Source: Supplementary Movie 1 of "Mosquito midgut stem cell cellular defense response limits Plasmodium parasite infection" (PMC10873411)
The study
The authors examine how progenitor cells (stem cells and enteroblasts) of the midgut epithelium in the mosquito Anopheles stephensi behave during infection with the rodent malaria parasite Plasmodium berghei, using fixed tissue, gene silencing and live imaging.

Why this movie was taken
It is live confocal imaging of a whole infected female (legs and head removed, midgut distended by a second blood meal and viewed through the cuticle), 10 days after infection. Transgenic line HP10 drives tdTomato (red) in midgut progenitors; the line also labels hemocytes. The parasite expresses GFP (green), which labels the oocyst, the stage that grows under the midgut basal lamina. No gene silencing is mentioned for this movie. Single panel, top view; Movie 2 is the side view. Z-stacks had 1 µm steps. Methods state one stack every 10 min, but the printed clock and 115 frames imply about 5 min per frame. The clock runs from 0 to about 9 h 30 min. Scale bar 20 µm.

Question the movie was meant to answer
How do the red cells and the green oocyst each behave over several hours, and do they interact?

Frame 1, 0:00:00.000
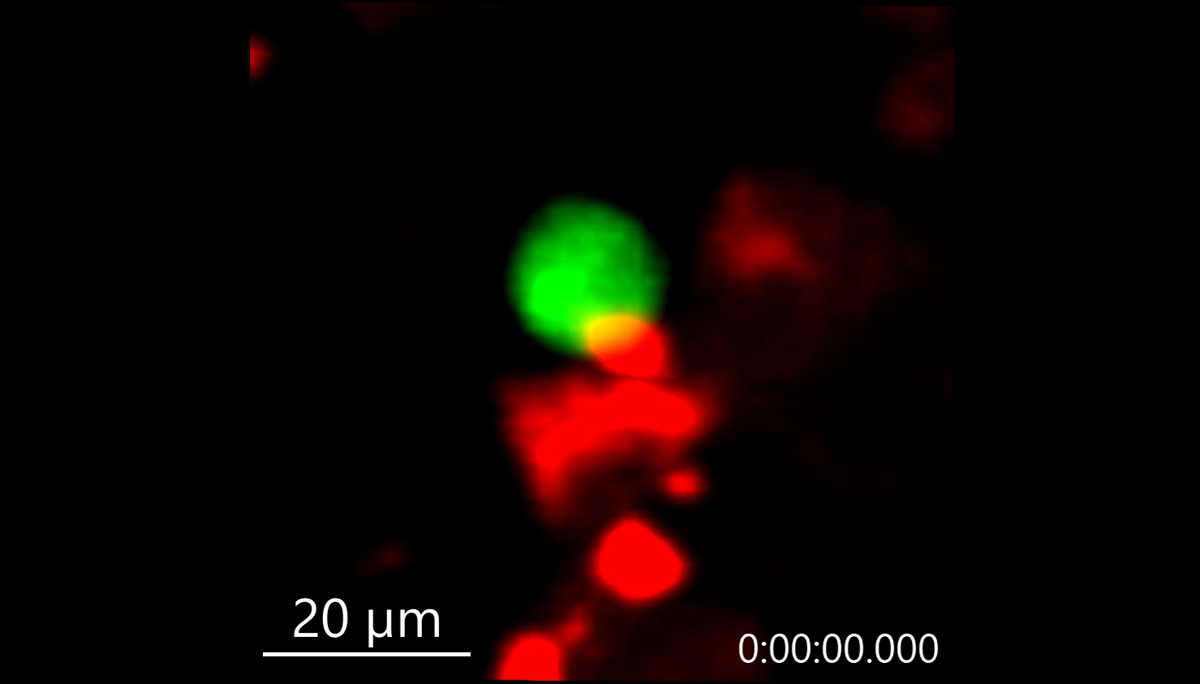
The midgut of this female is a single layer of large absorptive enterocytes resting on a basal lamina, with small progenitors (stem cells and enteroblasts) tucked at the base to replace cells lost to feeding and infection. *Plasmodium* ookinetes cross that layer, then lodge beneath the lamina and become oocysts, which take up host nutrients, replicate their nuclei and eventually bud sporozoites. Parasite and progenitors therefore share the same thin basal space, and the movie asks whether they meet there and what each does to the other.

At day 10 the GFP-expressing oocyst is intact, rounded and about 15 µm across. A second oocyst outside this view, visible in the side view of the same recording, is clearly larger, so this one may be growing slowly or stunted. Its GFP is uneven, with one brighter region that may be thicker or denser cytoplasm. A compact tdTomato cell, roughly 7–8 µm wide, overlaps the oocyst's edge; from above this could be true contact or one lying over the other. Just beyond it sits a broader, irregular tdTomato cell or group of cells about 20 µm across, and further off are more compact cells. Their size fits progenitors, with the dimmer, larger profiles perhaps differentiating daughters that retain tdTomato, but HP10 also labels hemocytes, which patrol the outer face of the lamina, so identity is unsettled.

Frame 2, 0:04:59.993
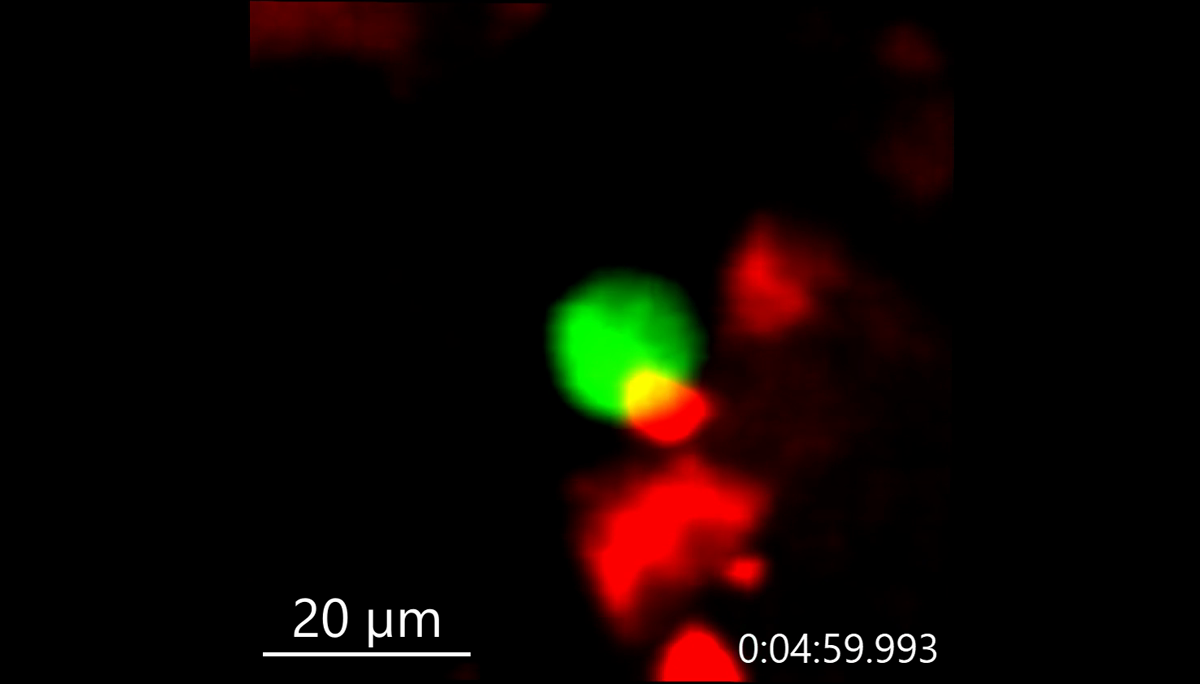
The midgut wall is shifting and apparently stretching, carrying the parasite and its tdTomato neighbours with it. The oocyst moves about 8 µm in five minutes, but oocysts are non-motile, and the surrounding cells travel the same general way. Gut muscle contraction or settling of the blood-filled gut is the probable cause, though some drift of the whole mosquito could contribute. The displacement is uneven, only about 4 µm for the dim cell beside the oocyst and 10 µm or more for those on the far side of the compact cell, so the tissue is also deforming or tilting.

Through this, the compact cell keeps nearly the same position on the oocyst's edge, while a gap of a few micrometres opens between it and the broad tdTomato profile. That fits attachment to the oocyst or to the same patch of wall, but does not prove contact. The oocyst keeps its size and round outline; its broader bright GFP region probably reflects a changed viewing angle or depth.

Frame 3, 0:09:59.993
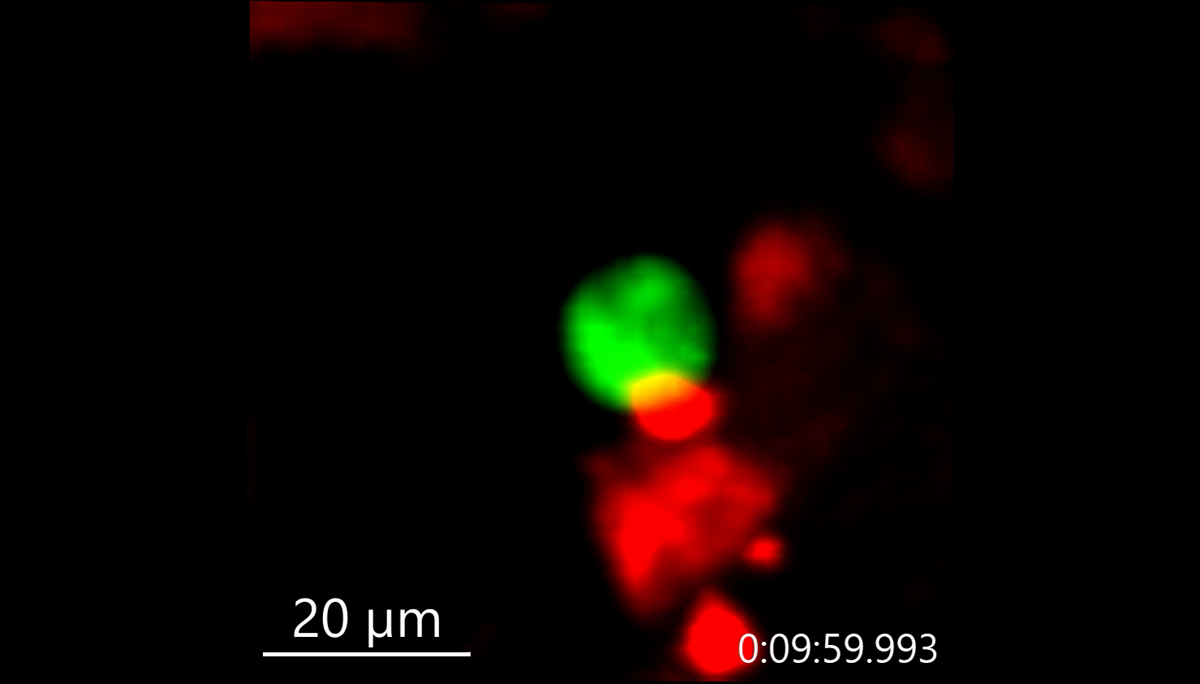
The midgut wall is still settling, but far more slowly: the oocyst shifts about 2 µm, against 8 µm in the previous interval, and the cells on the far side of the compact cell move about 3 µm the same way. The compact tdTomato cell moves less than 1 µm, so the oocyst slides slightly outward relative to it and their overlap shrinks to a shallower cap, while the gap to the broad profile narrows. This weakens the idea that cell and oocyst are rigidly attached. The cell may be shifting along the oocyst's surface, but tissue tilting between two objects at different depths would look the same, so active migration is not shown.

The oocyst stays about 15 µm across, with no sign of damage. The broad tdTomato profile now has a bright lobe beside a dimmer, patchy area, suggesting either several cells or one large cell with uneven thickness; its partial dimming probably reflects depth rather than lost reporter.

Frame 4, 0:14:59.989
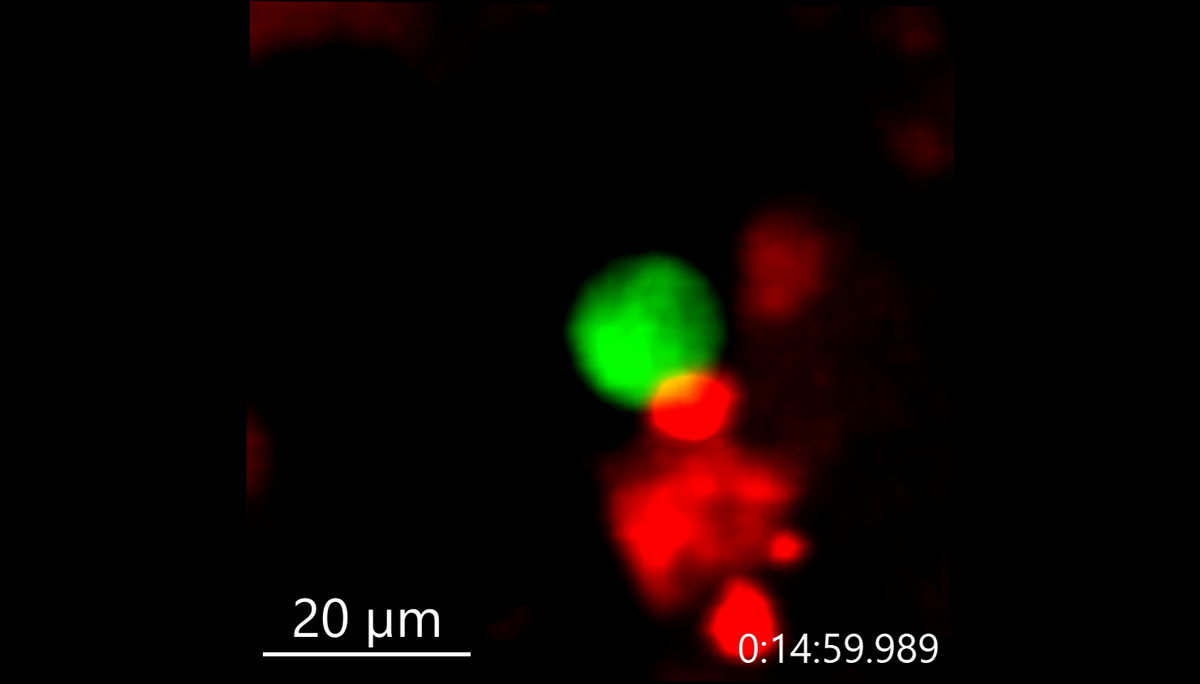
The midgut wall keeps deforming slowly, and the compact tdTomato cell now moves with the other tdTomato cells rather than with the oocyst. The oocyst and the dim cell beside it shift only about 1 µm, while the compact cell, the broad profile and the small knob of tdTomato by the farthest compact cell all move 1.5–2 µm the same way. The two sides of the parasite therefore move by different amounts, which suggests local shear of the wall, probably from muscle tone or gut settling, rather than several cells migrating independently. The farthest cell is partly cut off by the edge of the imaged area, so its own movement cannot be judged.

The compact cell slips about 1 µm along the oocyst's edge, and their overlap narrows from about a third of the cell to a quarter. This further weakens rigid attachment, although loose contact or separation in depth remains possible. The oocyst stays round and about 15 µm across. A darker centre between brighter lobes is now clearer in the broad profile, which could be a boundary between cells or a thinner or tdTomato-poor region within one; no division is evident.

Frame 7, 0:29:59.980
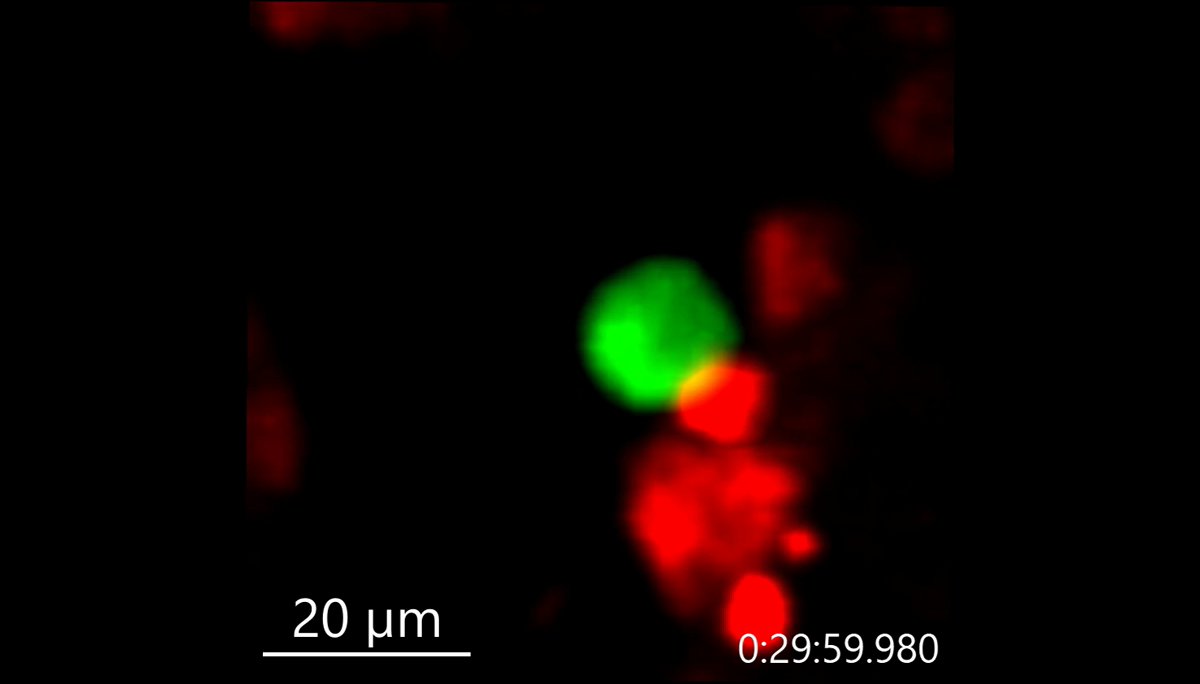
The compact tdTomato cell now moves independently of its surroundings, creeping round the oocyst's edge toward the dim cell. It travels about 3 µm, whereas the oocyst, the dim cell, the broad profile and the far compact cell all shift only about 1.5 µm. The resulting 1.5–2 µm slip builds up gradually over the 15 minutes. The cell stays against the oocyst's edge throughout, and the overlap becomes a band along the oocyst's curve.

This revises the earlier reading that it simply moves with the other tdTomato cells: wall shear explains less when neighbours on either side move alike. The cell also turns from rounded to angular, and its extent away from the dim cell changes, which fits a motile cell remodelling its actin cortex while loosely held to the oocyst. Tilt acting on a cell at another depth remains possible, and a patrolling hemocyte is as plausible as a progenitor.

The oocyst keeps its size and shows no damage; its bright GFP region narrows on the side away from the cell, probably through slight rotation or a depth change.

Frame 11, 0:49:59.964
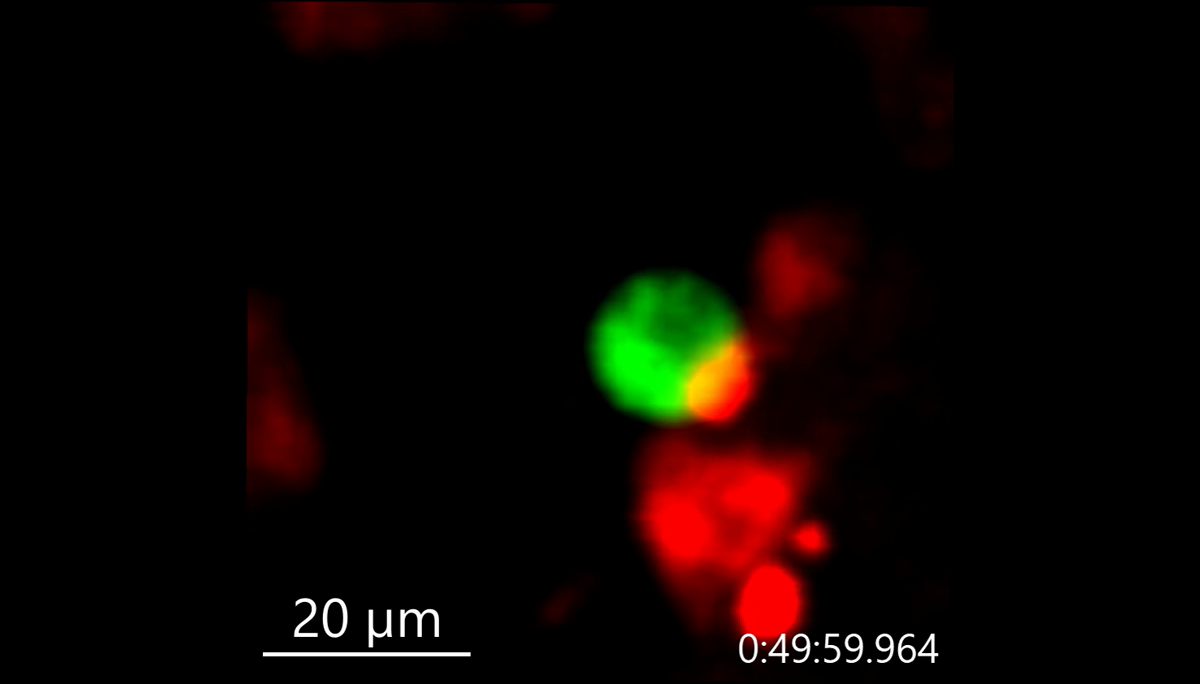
The compact tdTomato cell is now moving onto the oocyst as well as round it, strengthening the case for active migration. Over 20 minutes it advances about 2 µm toward the dim cell, while the oocyst moves about 1.5 µm roughly the opposite way, giving a slip of just over 3 µm. The overlap widens steadily from about a fifth of the cell to nearly two-thirds, and a gap opens between it and the broad profile. Those other tdTomato cells move only 1–1.5 µm, so simple wall drift explains this poorly.

The cell's angular outer side draws in, leaving a smaller oval aligned with the oocyst's curve. It is probably retracting its rear and spreading over the parasite by actin remodelling: the side view of this recording shows tdTomato cells stacked on the oocyst's face nearer the imaged surface, so the overlap is a cell lying on top, not inside. Engulfment is not shown. Either a progenitor or a hemocyte could do this.

The oocyst stays round and about 15 µm across. Its GFP-poor region looks darker and patchier, perhaps from a depth change or uneven cytoplasm, but there is no clear damage.

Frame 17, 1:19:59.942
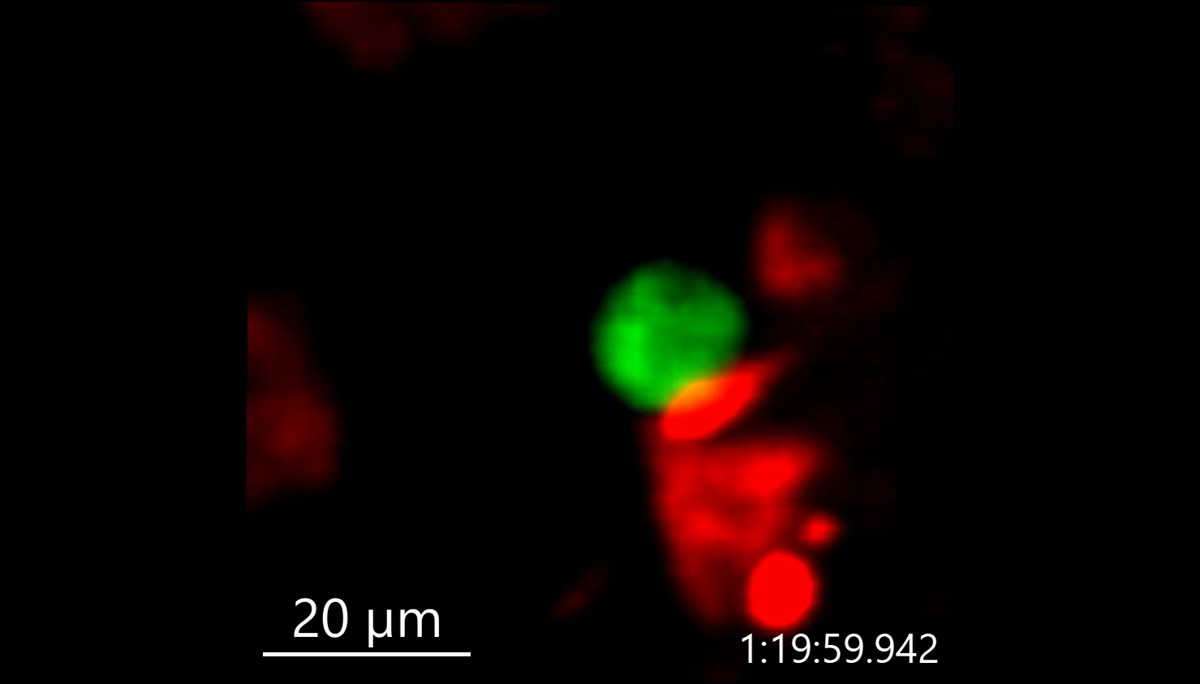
The compact tdTomato cell reverses course and stretches along the oocyst instead of continuing onto it. It first swells outward again on its free side, then from about 1:05 sends out a tapering process away from the parasite while its opposite end creeps round the oocyst's edge toward the broad profile. By 1:20 it is a spindle roughly 14 µm long including its faint tip, its centre displaced about 3 µm relative to the oocyst. The other tdTomato cells and the oocyst drift only 1–2 µm, roughly opposite to it, so passive wall motion is a poor explanation.

The earlier advance onto the oocyst was therefore transient: overlap falls from nearly two-thirds of the cell to a narrow band of about a fifth. Probably actin protrusion at one end outpaces retraction at the other, a probing behaviour open to a hemocyte or a motile progenitor.

The oocyst stays round and close to 15 µm across. Its GFP dims gradually, as does part of the broad profile. In the side view the oocyst is sinking slightly away from the imaged surface while a second oocyst holds its GFP, so increasing depth is a likelier cause than bleaching or parasite damage.

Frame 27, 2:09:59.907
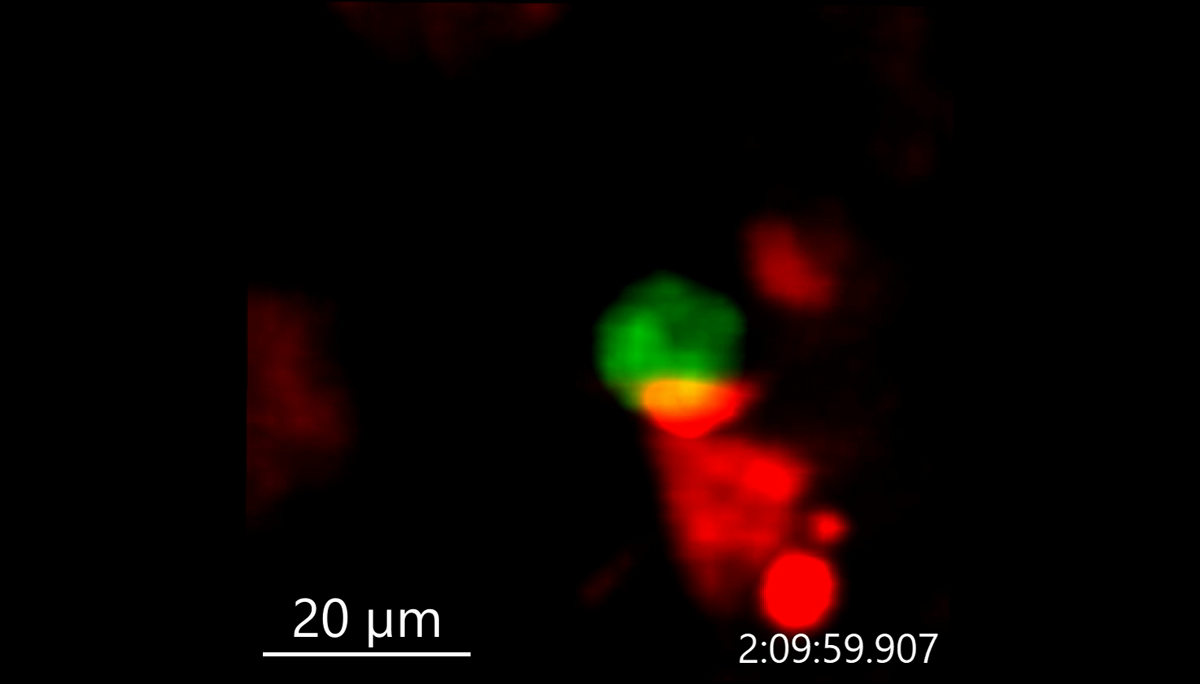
The compact tdTomato cell draws its process back in and moves onto the oocyst for a second time, still working round the edge away from the dim cell. From about 1:30 to 1:45 the process thins; it then shortens as the body widens and swings to follow the parasite's curve. By 2:10 the spindle has shrunk to roughly 11–12 µm, and overlap has grown steadily from a narrow band to more than half the cell. Its centre shifts about 2 µm, while the far compact cell moves about 1.5 µm roughly the opposite way, so wall drift remains a weak explanation. Repeated extension and withdrawal suggests exploratory crawling with renewed adhesion, probably actin-driven; the side view places the cell on top of the oocyst, without showing whether their membranes touch.

The oocyst's outline stays largely intact, though its visible width drops to between 13 and 14 µm as the rim fades. Its GFP keeps falling while the dim cell and broad profile hold their tdTomato signal. Bleaching is unlikely, because a second oocyst in the side view keeps its GFP. This oocyst has sunk about 1 µm further beneath the tdTomato cell, so more overlying tissue probably dims it; declining parasite health cannot be excluded.

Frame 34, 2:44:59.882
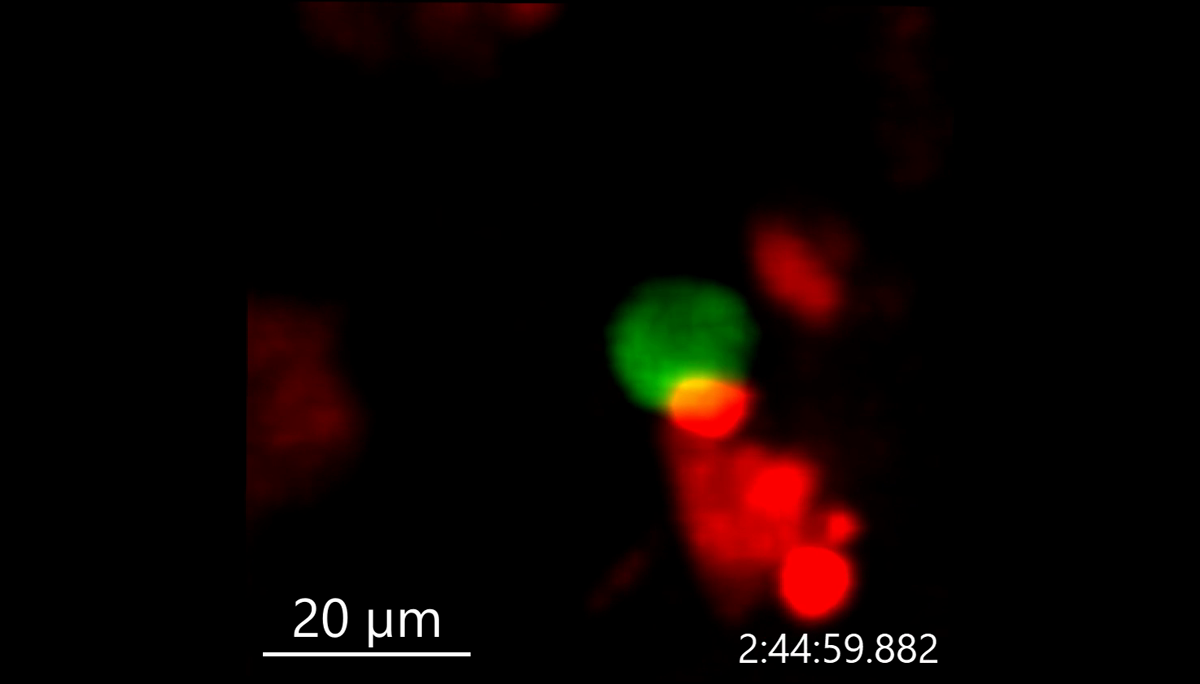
The compact tdTomato cell pauses its crawl and rounds up against the oocyst, pulling in both ends. It first lies flattened along the parasite's edge, with roughly half of it overlapping. From about 2:30 it then shortens from 11–12 µm to roughly 8 µm, and overlap stays near half the cell. A faint tapering trace on its side toward the dim cell largely disappears, probably the last of the earlier process. Its centre shifts nearly 2 µm, but the other tdTomato cells and the oocyst move 1–2 µm in broadly the same direction, so most of this is wall drift. Cortical contraction probably drives the rounding, although the side view shows a narrower, tall tdTomato column over the oocyst, so the cell may also be turning end-on. No division is visible.

In the broad profile, one lobe becomes larger, brighter and better defined. This favours a separate cell there, rising toward the imaged surface or rounding up, over uneven thickness.

The oocyst stays round, though its visible width is down to about 13 µm as its rim dims. Its GFP loses its bright lobe and becomes more even, near its faintest so far. A second oocyst in the side view does not fade, so depth or rotation explains this better than bleaching, and there is no visible damage.

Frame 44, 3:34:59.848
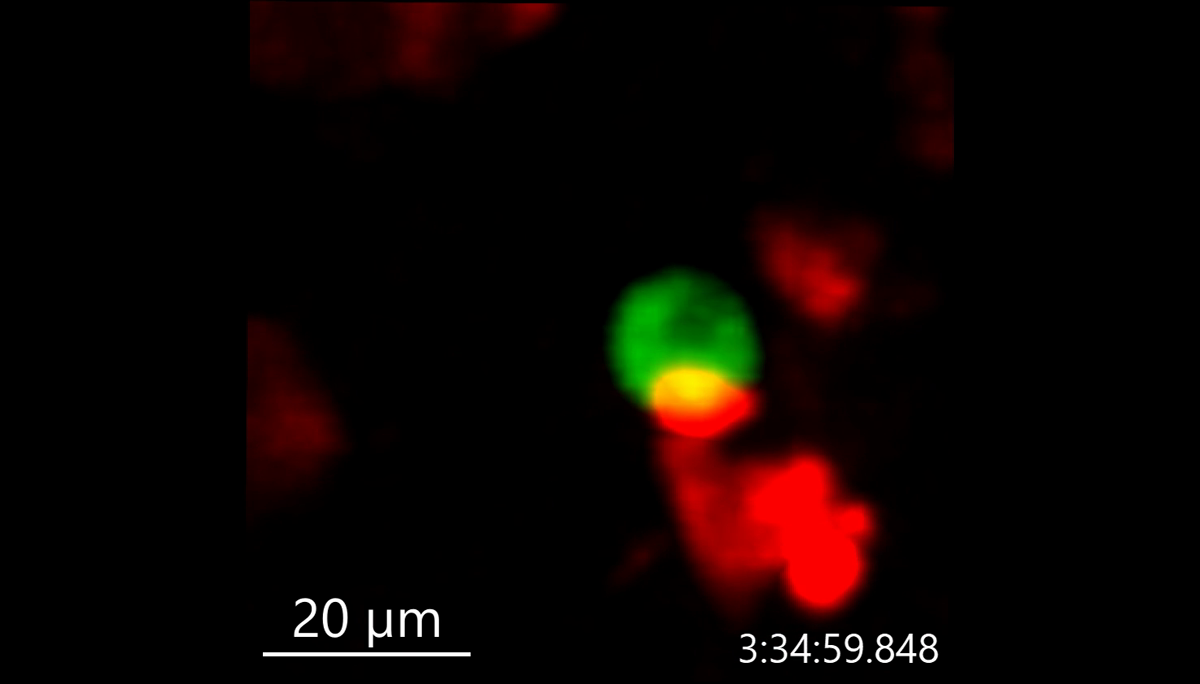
The compact tdTomato cell leaves its rounded pause and spreads over the oocyst again, this time broadening rather than crawling away. It widens gradually from about 8 to 10 µm along the parasite's curve while its inner edge moves about 1 µm further over it, so just over half the cell now overlaps. Its outer edge and the oocyst barely shift sideways, so lateral wall drift explains little. In depth, however, the side view shows the oocyst rising about 4 µm toward the imaged surface as the cell above it changes from a tall column to a flatter cap. Actin-driven spreading with renewed adhesion is probable, but the rising parasite may also be pressing the cell flat. Direct contact is likely but below the resolution, and engulfment is not seen.

In the neighbouring cluster, the bright lobe enlarges and a tdTomato bridge to the far compact cell builds steadily from about 2:55, until the two profiles look continuous. The cells may be drawing together or extending processes toward each other, but overlap at different depths would look the same, and fusion is not shown.

The oocyst's visible width recovers to about 14 µm and its GFP brightens again as it rises, so the earlier fading was probably a reversible depth effect rather than bleaching or parasite decline.

